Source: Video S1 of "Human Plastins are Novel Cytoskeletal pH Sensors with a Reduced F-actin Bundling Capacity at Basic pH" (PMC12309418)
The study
The authors use purified proteins and cultured fibroblasts to test whether pH affects how the human actin-bundling proteins plastin 2 and plastin 3 (PLS2, PLS3) bind and bundle actin filaments.

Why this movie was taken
It is one of three example movies at pH 7.0 used to examine how filaments are arranged when PLS3 is present. There are no cells: rabbit skeletal muscle actin (1.5 µM, unlabelled) polymerises with 50 nM PLS3 in a coated chamber, imaged by TIRF microscopy. Magenta is TRITC-phalloidin, which binds filaments; PLS3 itself is not visible. Freshly grown barbed (fast-growing) ends look dimmer because phalloidin binds slowly; the authors tell bundles from single filaments by brighter fluorescence. Overlaid marks were added by the authors: circles, pointed ends; arrowheads, growing barbed ends; arrows, direction of elongation. White, yellow and cyan each mark one filament. Imaging began about 2 min after mixing. Printed clock 0 to 255 s, 18 frames (about 15 s apart if evenly spaced). Scale bar 5 µm.

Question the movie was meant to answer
As filaments grow in the presence of PLS3, do they associate with one another, and how are their ends oriented relative to each other where they do?

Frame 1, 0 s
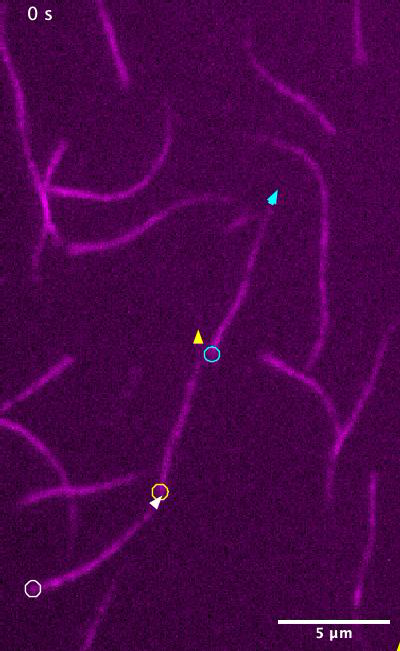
Purified actin is polymerising into polar filaments that add subunits mainly at the barbed end, while the pointed end grows far more slowly. PLS3 carries two actin-binding domains in one compact molecule, so it can bridge two filaments; by cryo-EM their axes lie about 15 nm apart [PMC9478642]. That spacing is below optical resolution, so a bundle should look like one brighter line. In cells, plastins bundle actin in protrusions, where filaments mostly share one polarity, yet in the same cryo-EM work T-plastin (PLS3) bridged parallel and antiparallel pairs about equally often. This mixture has no membrane or polymerising machinery to align filaments, so the experiment asks which orientations come together when PLS3 and filament growth act alone.

About two minutes after mixing, most filaments are still separate, evenly labelled and gently curved, with some ends fading as expected where phalloidin has yet to bind new polymer. The three marked filaments are each about 7 µm long, plausible for a few minutes' growth at 1.5 µM actin. They lie nearly head to tail: the white barbed end has just reached the yellow pointed end, and the yellow barbed end is beside the cyan pointed end. All three therefore point the same way, and further elongation could carry each along its neighbour's side. Elsewhere, filaments cross or touch, with a brighter stretch at upper left, but a single frame cannot distinguish crosslinking from simple overlap.

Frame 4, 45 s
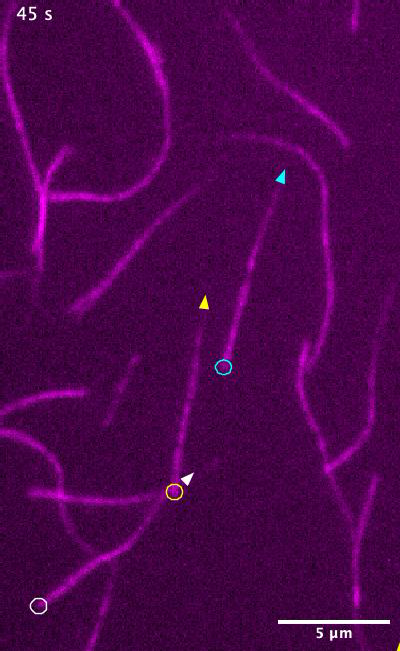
The filaments are elongating mainly at their barbed ends, and this has brought the marked ones past each other, but being side by side has not yet bundled them. Each marked filament gained roughly 1.5 to 2 µm in 45 s, or 12 to 16 subunits per second, about what free barbed ends manage at this actin concentration, so PLS3 is not obviously slowing growth.

The yellow barbed end now lies about 3 µm beyond the cyan pointed end, yet the two filaments run same-way parallel about 1 µm apart, far beyond PLS3's reach. Thermal bending swung the cyan pointed end away after it had been close by. The white barbed end has passed the yellow pointed end, so they touch or cross there without a shared bright stretch.

At upper left, two tails that were splayed have closed into one brighter segment that persists as neighbouring filaments sway. This favours PLS3 crosslinking over chance overlap, though the polarity there is unmarked.

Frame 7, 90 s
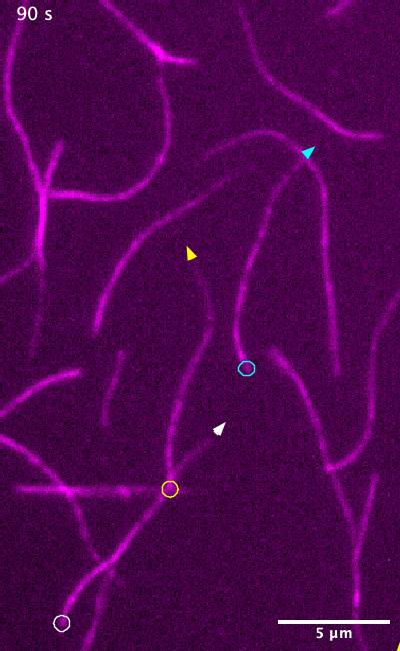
Elongation keeps bringing the marked filaments together without yet bundling them, so proximity alone is not enough. The yellow and cyan filaments each gained roughly 1.5 to 2.5 µm. The cyan pointed end swung to within about 1 µm of yellow's side, then drifted over 2 µm away, so thermal bending outpaced any capture by PLS3.

The white barbed end now extends about 3.5 µm beyond the yellow pointed end, and the two diverge as a Y. Yellow's pointed end stays on white's side while the rest of yellow bends, suggesting a local tether, through PLS3 or the coated surface. The cyan barbed end has met an unmarked curved filament at an angle.

At right, that curved filament's lower end has separated from the neighbour it touched at 45 s, so that contact was transient. By contrast, the bright upper-left segment persists. At the top, an evenly bright, blunt filament end now splays from another bright stretch, revealing two filaments there. Earlier, the dim, growing tip of the lower filament had reached that blunt end, and the stretch brightened afterwards. The blunt end is therefore probably a pointed end, which would make this unmarked pair parallel and staggered too.

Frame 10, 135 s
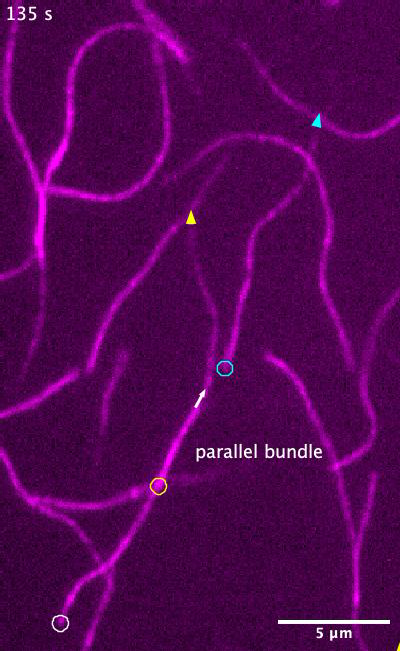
PLS3 has probably now captured the white and yellow filaments as a pair. At 105 s they still formed a Y, but by 120 s white's new barbed-end segment and the pointed-end part of yellow had closed into one line for about 3 to 3.5 µm, with white's faint tip still slightly splayed. That line is nearly twice as bright as yellow alone was there, as expected for two filaments. At 135 s the pair persists and the closed stretch is about 4 to 5 µm long. Most of the closure took under 15 s, too fast for elongation, so two existing segments zippered, and the free tip then followed. Yellow's pointed end stayed at the junction, which supports the earlier idea of a tether there. Once it held the filaments at a small angle, thermal bending could bring neighbouring sites within PLS3's reach. Both barbed ends point the same way, so this bundle is parallel, as the authors label it.

Yellow and cyan each gained roughly 1.5 to 2 µm, so yellow's barbed end keeps growing while its rear is bundled. Cyan's pointed end has swung to about 0.6 µm from yellow but remains separate.

At upper left, a long arch appeared within 15 s, probably an existing filament settling into the TIRF field.

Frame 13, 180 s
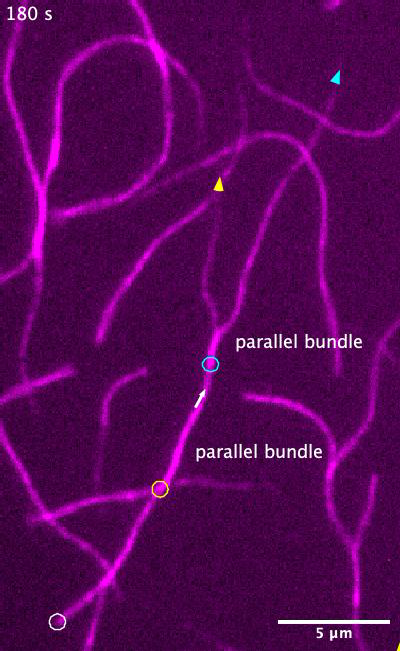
PLS3 has probably captured a second pair: cyan's pointed end is now joined to yellow's side. At 135 s cyan was separate, and through 165 s its pointed end hovered beside yellow while the two still formed a narrow V. By 180 s about 1.5 µm had closed into one brighter line. As with white and yellow, a pointed end lies at one end of the closed stretch and the fork opens toward the barbed ends, suggesting that zippering ran that way. Both filaments point the same way, so this bundle is parallel too, extending the staggered white-yellow-cyan chain.

The white-yellow bundle persists, supporting crosslinking over chance overlap. Yellow and cyan each gained roughly 1.7 µm, so bundling near their pointed ends has not visibly slowed their barbed ends.

Contact still does not guarantee bundling: a filament crossing steeply near yellow's pointed end keeps extending past, and at lower left its other end lay along a neighbour until 165 s, then separated into an X.

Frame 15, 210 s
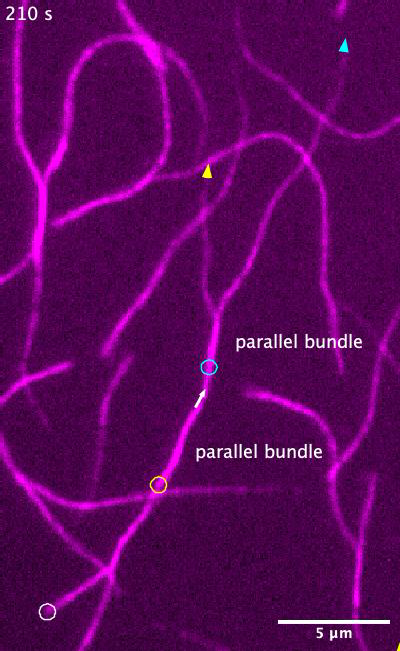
PLS3 is probably extending the yellow-cyan bundle. The closed stretch stayed near 1.7 µm until 195 s, then reached about 2.3 µm by 210 s. The fork moved toward the barbed ends, which supports zippering in that direction: each closed stretch holds the adjoining segments nearly side by side, so small thermal bends bring new sites within PLS3's reach. The white-yellow bundle persists, so both parallel pairs are stable while the free tails keep swinging.

Cyan's barbed end gained about 1.5 µm, so the longer bundle has not slowed it. Yellow advanced less, but its faint tip meets a crossing filament, so slowing is uncertain. The dim end of an arching filament above is growing toward yellow's tip, a possible opposite-polarity encounter.

Elsewhere, the lower-left X closed into a Y between 195 and 210 s as the free filament end swung back along its neighbour. Pairing there is reversible, perhaps because few crosslinks have formed.

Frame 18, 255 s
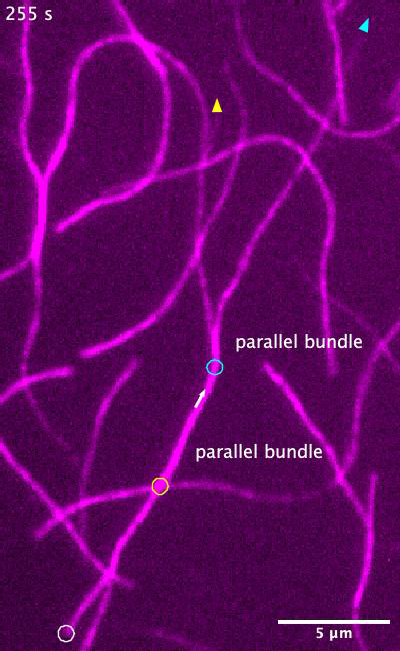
PLS3 is probably still holding both parallel bundles, but the second one gives way slightly at its open end. The yellow-cyan fork stayed about 2.3 µm from cyan's pointed end through 240 s, then receded to roughly 1.8 µm by 255 s, leaving a narrow V. The last crosslinks near the fork may therefore be reversible, while those nearer the pointed end hold. The white-yellow bundle stays closed. Its short stretch just before cyan's pointed end, earlier about as bright as one filament, rises to about one and a half times that, so white's barbed end has probably grown along yellow to near cyan's pointed end, with phalloidin binding the new polymer late.

Yellow's marked barbed end gained about 3 µm, arguing against lasting slowing at the crossing filament. Cyan gained about 1.2 µm, but its faint tip is near the field edge. Yellow's new polymer now overlaps the arching filament's dim, apparently opposing end. This may be an antiparallel encounter, but both segments are too faint to separate bundling from overlap. A brighter contact of about 1 µm with another filament appears only at 255 s.

At lower left, the pair reopened into an X by 240 s, reinforcing that pairing there is reversible. The two marked bundles are thus parallel and staggered, but they cannot show whether PLS3 excludes antiparallel pairing.

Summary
Purified actin grows mainly at its barbed ends, thermal bending swings the filaments together, and PLS3 probably holds some of the contacts that form. At 0 s the three marked filaments lie nearly head to tail, all pointing the same way. Elongation carries each past its neighbour's pointed end; yellow's barbed end gains about 11 µm over the movie, roughly the free rate expected at 1.5 µM actin. Growth alone does not pair them: white and yellow still form a Y at 105 s, and cyan's pointed end repeatedly nears yellow without staying.

By 120 s white and yellow close into one line about 3 to 3.5 µm long and nearly twice as bright as yellow alone; it reaches 4 to 5 µm by 135 s. By 180 s cyan's pointed end joins yellow's side, and that closed stretch lengthens from about 1.5 to 2.3 µm by 210 s, then opens back to about 1.8 µm at 255 s. Both pairs persist to the end while their free tails keep bending. Other contacts stay loose; the lower-left pair opens and closes repeatedly.

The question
Partly answered. Filaments do associate: white-yellow from 120 s and yellow-cyan from 180 s, with persistence to 255 s and doubled brightness in the first pair favouring crosslinking over chance overlap. In both pairs the barbed ends point the same way and the pointed ends are staggered, so both bundles are parallel (135, 210 and 255 s frames). An unmarked pair at the top is probably parallel too, because a dim growing tip met a bright blunt end.

The movie cannot say whether PLS3 prefers this polarity. It marks two pairs in one chain, which began aligned, so geometry may have favoured parallel pairing, and the possible antiparallel encounter at 255 s is unresolved. The authors' companion examples show an antiparallel and a mixed bundle with PLS3, and cryo-EM found both orientations about equally often [PMC9478642], so this is one possible outcome. Without a PLS3-free control or another pH, neither PLS3's role nor any pH effect is tested here.

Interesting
1. White's barbed end is unmarked after bundling, but the stretch just before cyan's pointed end rises from about one filament's brightness at 150 s to about 1.6 times that at 255 s. White probably kept growing inside the bundle. At its earlier speed it would reach cyan near 165 to 180 s, when cyan is captured, so it may have helped recruit cyan. That is a guess, and saturated brightness hides any third filament there. Two-colour actin and unsaturated imaging would tell.

2. Both closed stretches start at a pointed end, with the fork opening toward barbed ends. PLS3 may bind older polymer better, or the staggered geometry may dictate this. The pattern is clear but rests on two marked pairs; labelled PLS3 and filaments of known age would separate these causes.

3. Yellow's pointed end stays nearly fixed while white's swings, so a tether may seed pairing by limiting motion. I am moderately sure of the fixation, unsure whether PLS3 or the surface causes it. Varying surface tether density, with and without PLS3, would test this.

